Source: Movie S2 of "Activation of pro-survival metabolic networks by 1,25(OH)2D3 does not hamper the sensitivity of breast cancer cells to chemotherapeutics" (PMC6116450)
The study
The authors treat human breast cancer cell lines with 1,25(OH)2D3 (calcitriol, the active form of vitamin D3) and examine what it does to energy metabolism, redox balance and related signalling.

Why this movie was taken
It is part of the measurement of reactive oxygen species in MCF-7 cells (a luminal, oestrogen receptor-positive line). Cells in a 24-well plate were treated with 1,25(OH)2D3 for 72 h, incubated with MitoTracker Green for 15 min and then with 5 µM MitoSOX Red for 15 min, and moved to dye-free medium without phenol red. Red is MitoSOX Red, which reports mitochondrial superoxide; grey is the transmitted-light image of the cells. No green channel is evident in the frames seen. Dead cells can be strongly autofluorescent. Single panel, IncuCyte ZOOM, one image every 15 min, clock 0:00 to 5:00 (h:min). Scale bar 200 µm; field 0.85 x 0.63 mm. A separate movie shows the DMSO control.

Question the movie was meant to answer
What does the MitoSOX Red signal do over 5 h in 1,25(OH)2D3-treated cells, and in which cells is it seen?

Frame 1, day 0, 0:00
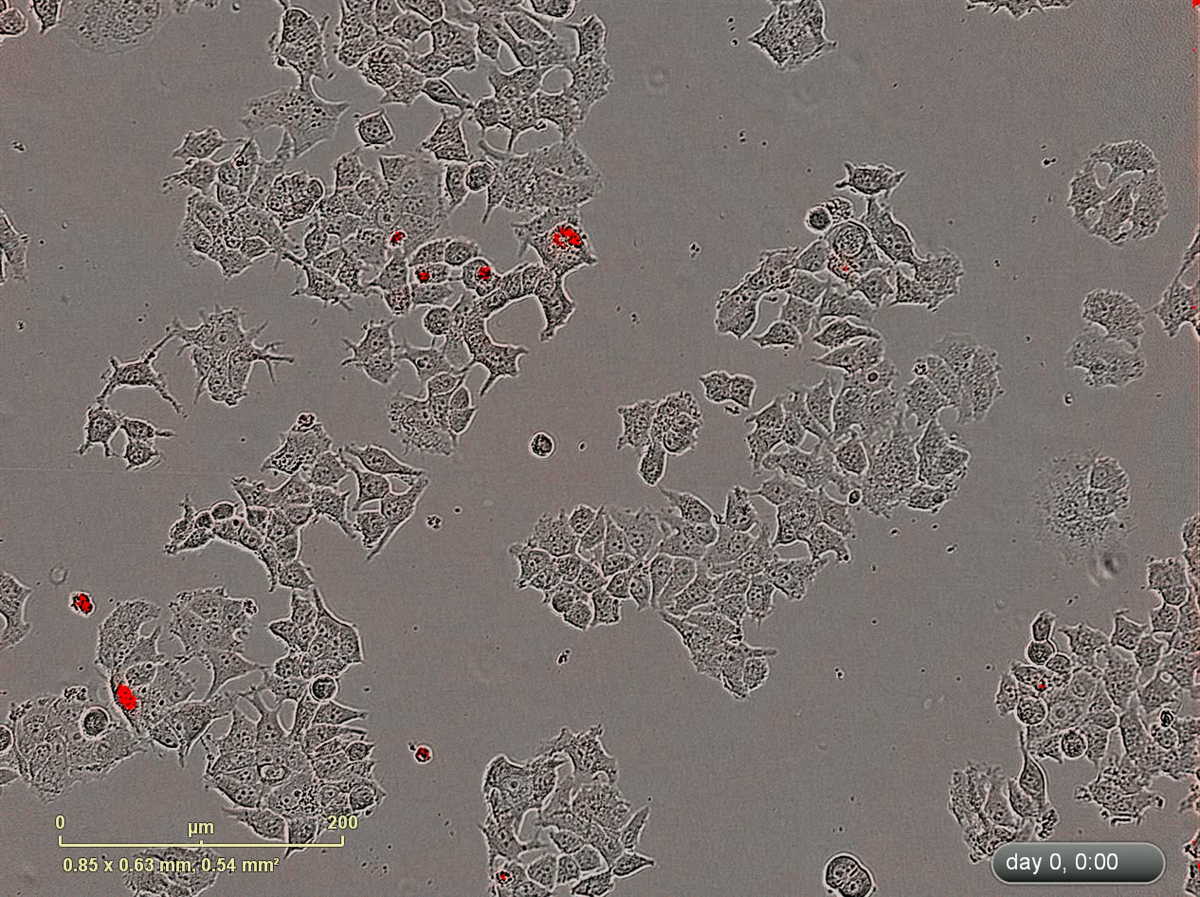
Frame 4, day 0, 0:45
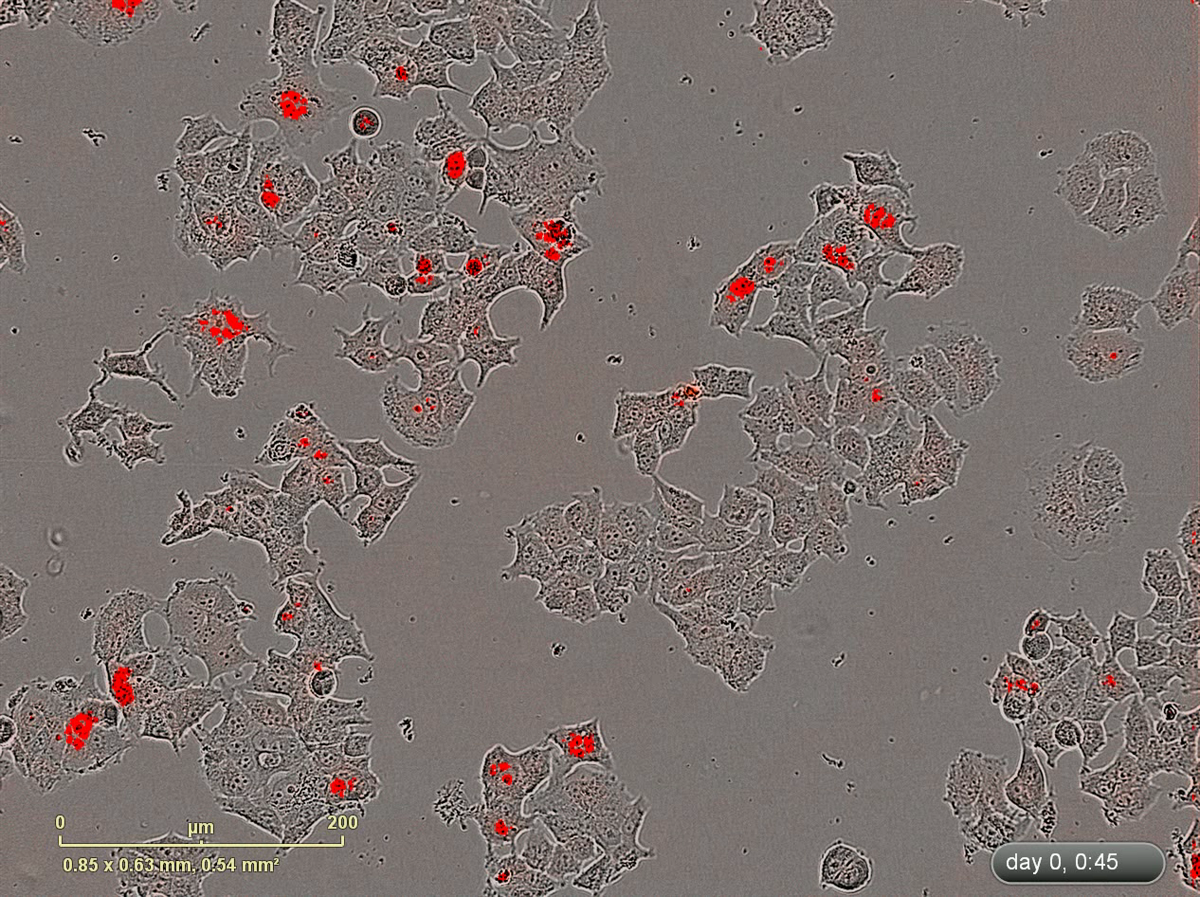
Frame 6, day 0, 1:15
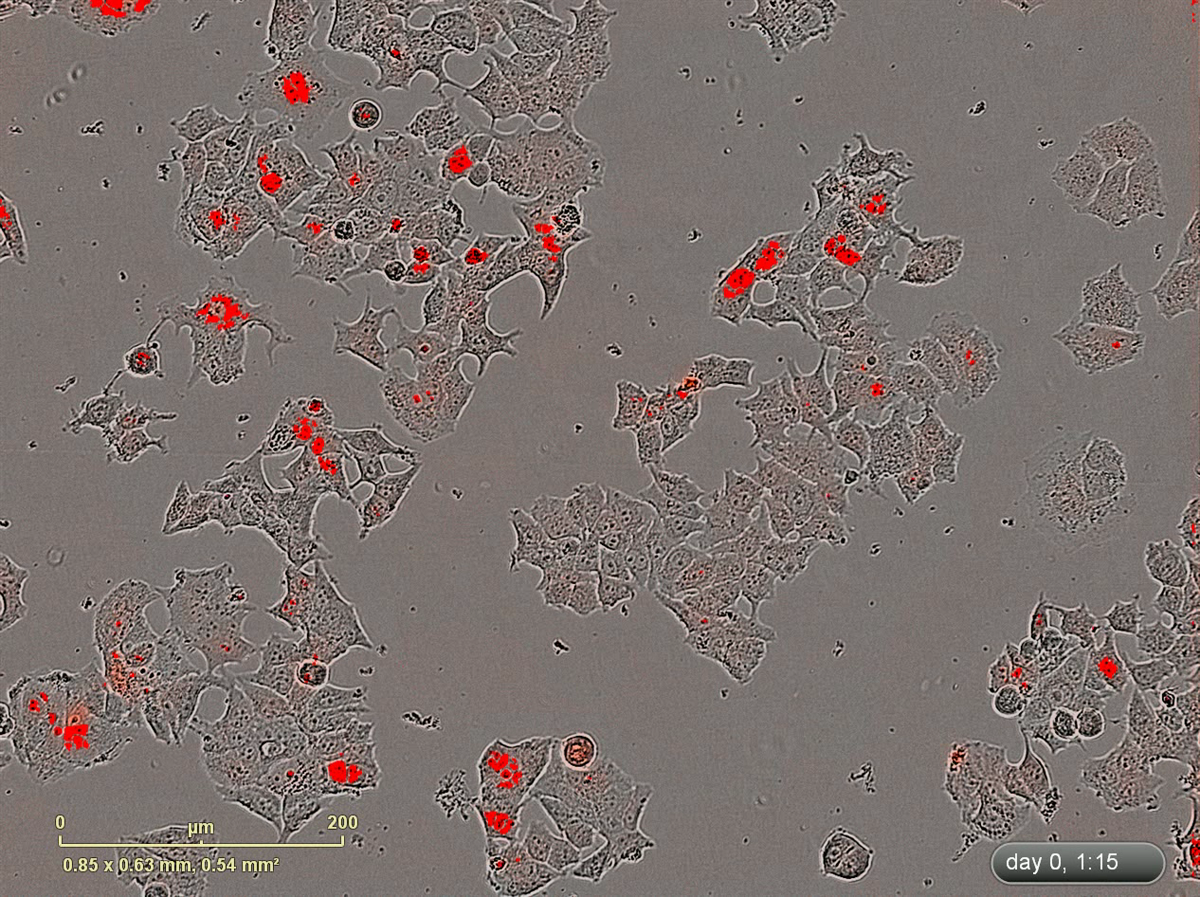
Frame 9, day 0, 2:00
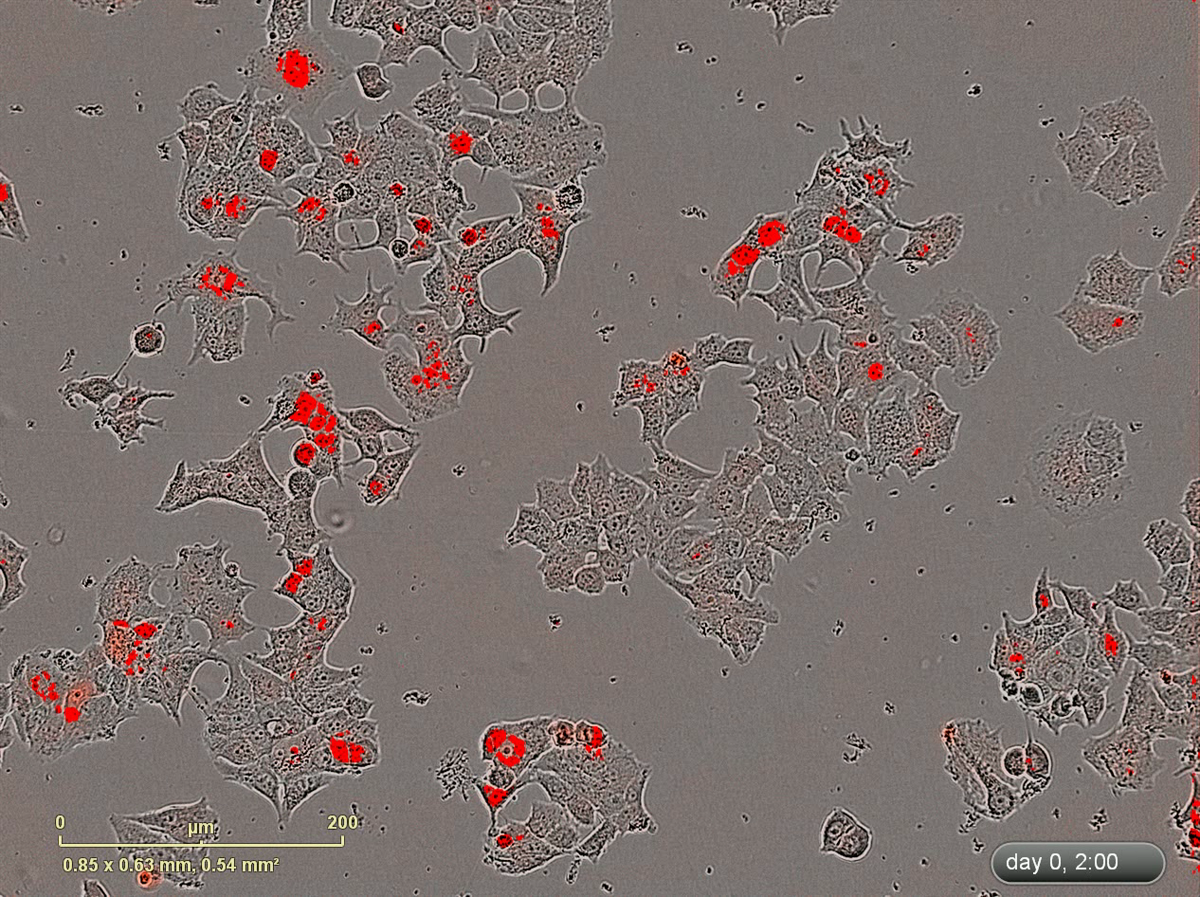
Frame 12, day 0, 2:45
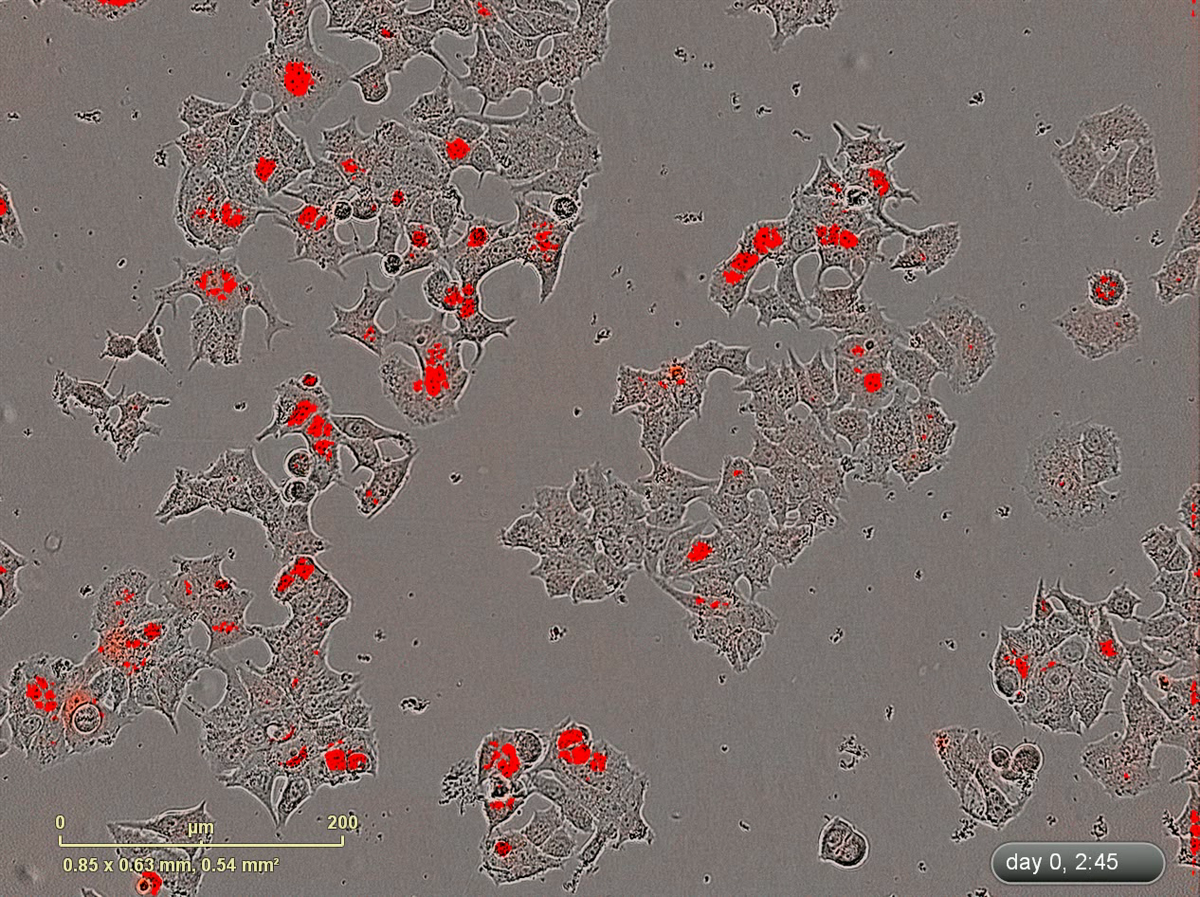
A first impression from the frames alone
Label first appears on small, dense nucleolus-like bodies and later as clumps over and beside the nucleus. Frames: the first signal is a few small dots coinciding with dense round bodies inside what look like nuclei, with clumps appearing later. Established: oxidised MitoSOX fluoresces strongly on nucleic acid and can relocate to the nucleus. Inference: in this cell oxidised dye may reach nucleolar RNA or DNA before mitochondrial signal is detectable, as expected if 5 µM loading overfills mitochondria or their potential is low. The isolated spread cell nearby instead shows a ring around a clear centre, so localisation may differ between cells.

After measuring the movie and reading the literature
Superoxide dye sometimes lights nucleolus-like spots first
In some breast cancer cells, a dye meant to report superoxide in mitochondria first became strongly visible on dense nucleolus-like spots and only later in patches over and around the nucleus, although the display may exaggerate that order.

What cannot be tested comes first. The movie has no nucleolar, DNA or mitochondrial marker and no raw fluorescence, so 'nucleolus' is read from phase images, and whether dye reaches it before mitochondria cannot be decided.

What is seen supports the first reader. In the fan-shaped group a dense round body, unlabelled in frames 1-2, is the only solid red object in frame 3; three bodies in two adjacent nuclei are red in frame 4. Frame 5 adds dots, some away from nuclei. From frame 7 the neighbouring nucleus and its surroundings fill with clumps, while the first body stays compact.

Other cells begin similarly, including the isolated cell offered as a contrast: its ring follows a central dot at frame 2. By eye, unblinded, 13 of 30 early spots, in about 11 cells, look nucleolar; 17 do not or cannot be called. Scored on the previous frame, 19 of 49 treated spots and 6 of 14 DMSO spots lie in the darkest tenth of their neighbourhood, where about a tenth is expected. The strictest version was weak (3 of 18; DMSO 0 of 12). It is therefore a subset behaviour, probably not confined to treatment; one field per condition cannot compare rates.

The likely cause is ordinary dye chemistry: ethidium-type products brighten on DNA and double-stranded RNA and relocate to nuclei, and nuclear and nucleolar MitoSOX has been described in time-lapse, there as a late phase. What would be new is only the early appearance in MCF-7 at 5 µM.

The order may be exaggerated by display. Red has two levels, faint tint and solid colour, with few values between, and the analysis used an area mask with a top-hat filter, which favours compact spots over diffuse cytoplasm. Faint tint around the nucleus is already visible in frame 2. In one cell the centre loses solid red at frame 4 but keeps more tint than at the start (29 against 6). Whether the frames were filtered, or only saturated, is unknown. Overloading, low membrane potential and light-driven oxidation are untested.

The source paper calls the signal mitochondrial; Fig 3, its only figure of this experiment, is too coarse to show the compartment. The result is a caution: in some cells the signal probably includes nucleolar or nuclear dye. How much this affects the plotted difference was not measured. A nucleolar marker, the MitoTracker channel and unfiltered fluorescence would settle the order.

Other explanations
1. Threshold/top-hat order effect (0.6 that it contributes; compatible with the best explanation). Methods state a top-hat filter, which favours compact spots over diffuse cytoplasm. For: two-level red; one cell drops from solid to salmon between frames 5 and 7 (chroma 110 to 32); the isolated cell's centre loses solid red at frame 4 yet keeps tint 29 against 6 at frame 1, each a single cell in a fixed box. Against as sole cause: it cannot place local maxima on nucleoli without dye. Not shown: that the displayed frames were filtered; saturation would look similar.
2. Perinuclear mitochondria above or below the nucleus (0.2). For: widefield, no marker. Against: single compact spots on one central body in several cells.
3. Codec/dark-pixel artefact (below 0.05). Against: scored on the previous frame; R-G is raised over bright-rim pixels too; most dark bodies stay grey.
4. Dense bodies are vacuoles, lipid or lysosomes (0.1; most plausible for the bright-rimmed one). Against: central position in an oval nucleus.
5. Dying-cell autofluorescence (below 0.05 here): these cells stay spread for hours.

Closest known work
Nearest: PMC6097638 (opened): time-lapse MitoSOX, 500 nM, pulmonary artery endothelial cells with Hoechst masks; says the steady-state signal may come from binding to nuclei, giving 'apparent nuclear and nucleolar localization', after initial binding to mitochondrial DNA. Same: nucleolar MitoSOX over time in live cells. Differs: late rather than first, cell type, 10-fold lower dose, nuclear marker. 
PMC6278870, MitoNeoD (opened): ethidium products bind DNA and double-stranded RNA with 10-40-fold brightening and relocate to the nucleus; under 5 µM MitoPQ MitoSOX stained 78% of nuclei. Same: mechanism. Differs: no nucleoli or onset order.
PMC5937758, PMC6912540 (opened): no match.
Left as new: only the apparent early, above-threshold nucleolus-like dots in MCF-7 at 5 µM, in a subset of cells and without markers.

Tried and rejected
Against the reading: first automated test weak (3 of 18, p=0.04; DMSO 0 of 12, p=0.64), with few events and strict registration; replaced by masked matching, then a blob score. Three scores were tried, so p values are indicative. Many registrations were poor: 49 of 76 exceeded 0.4 and 11 exceeded 0.6. Core-versus-ring tint one frame before threshold was higher at the core (35 of 49 treated, 13 of 14 DMSO), but sites were selected by later brightness, so this does not show that nucleoli lead. Some DMSO detections are red dots on empty background (events 0 and 24), a false-positive floor. The tint trace of the isolated cell after frame 5 is unusable because the cell moves out of the fixed box. Frame 22 duplicates 21 and was dropped. Comparing nucleolar fraction between treatments was abandoned: one field each and few DMSO events. No call was left for further tests; raw fluorescence is not available.

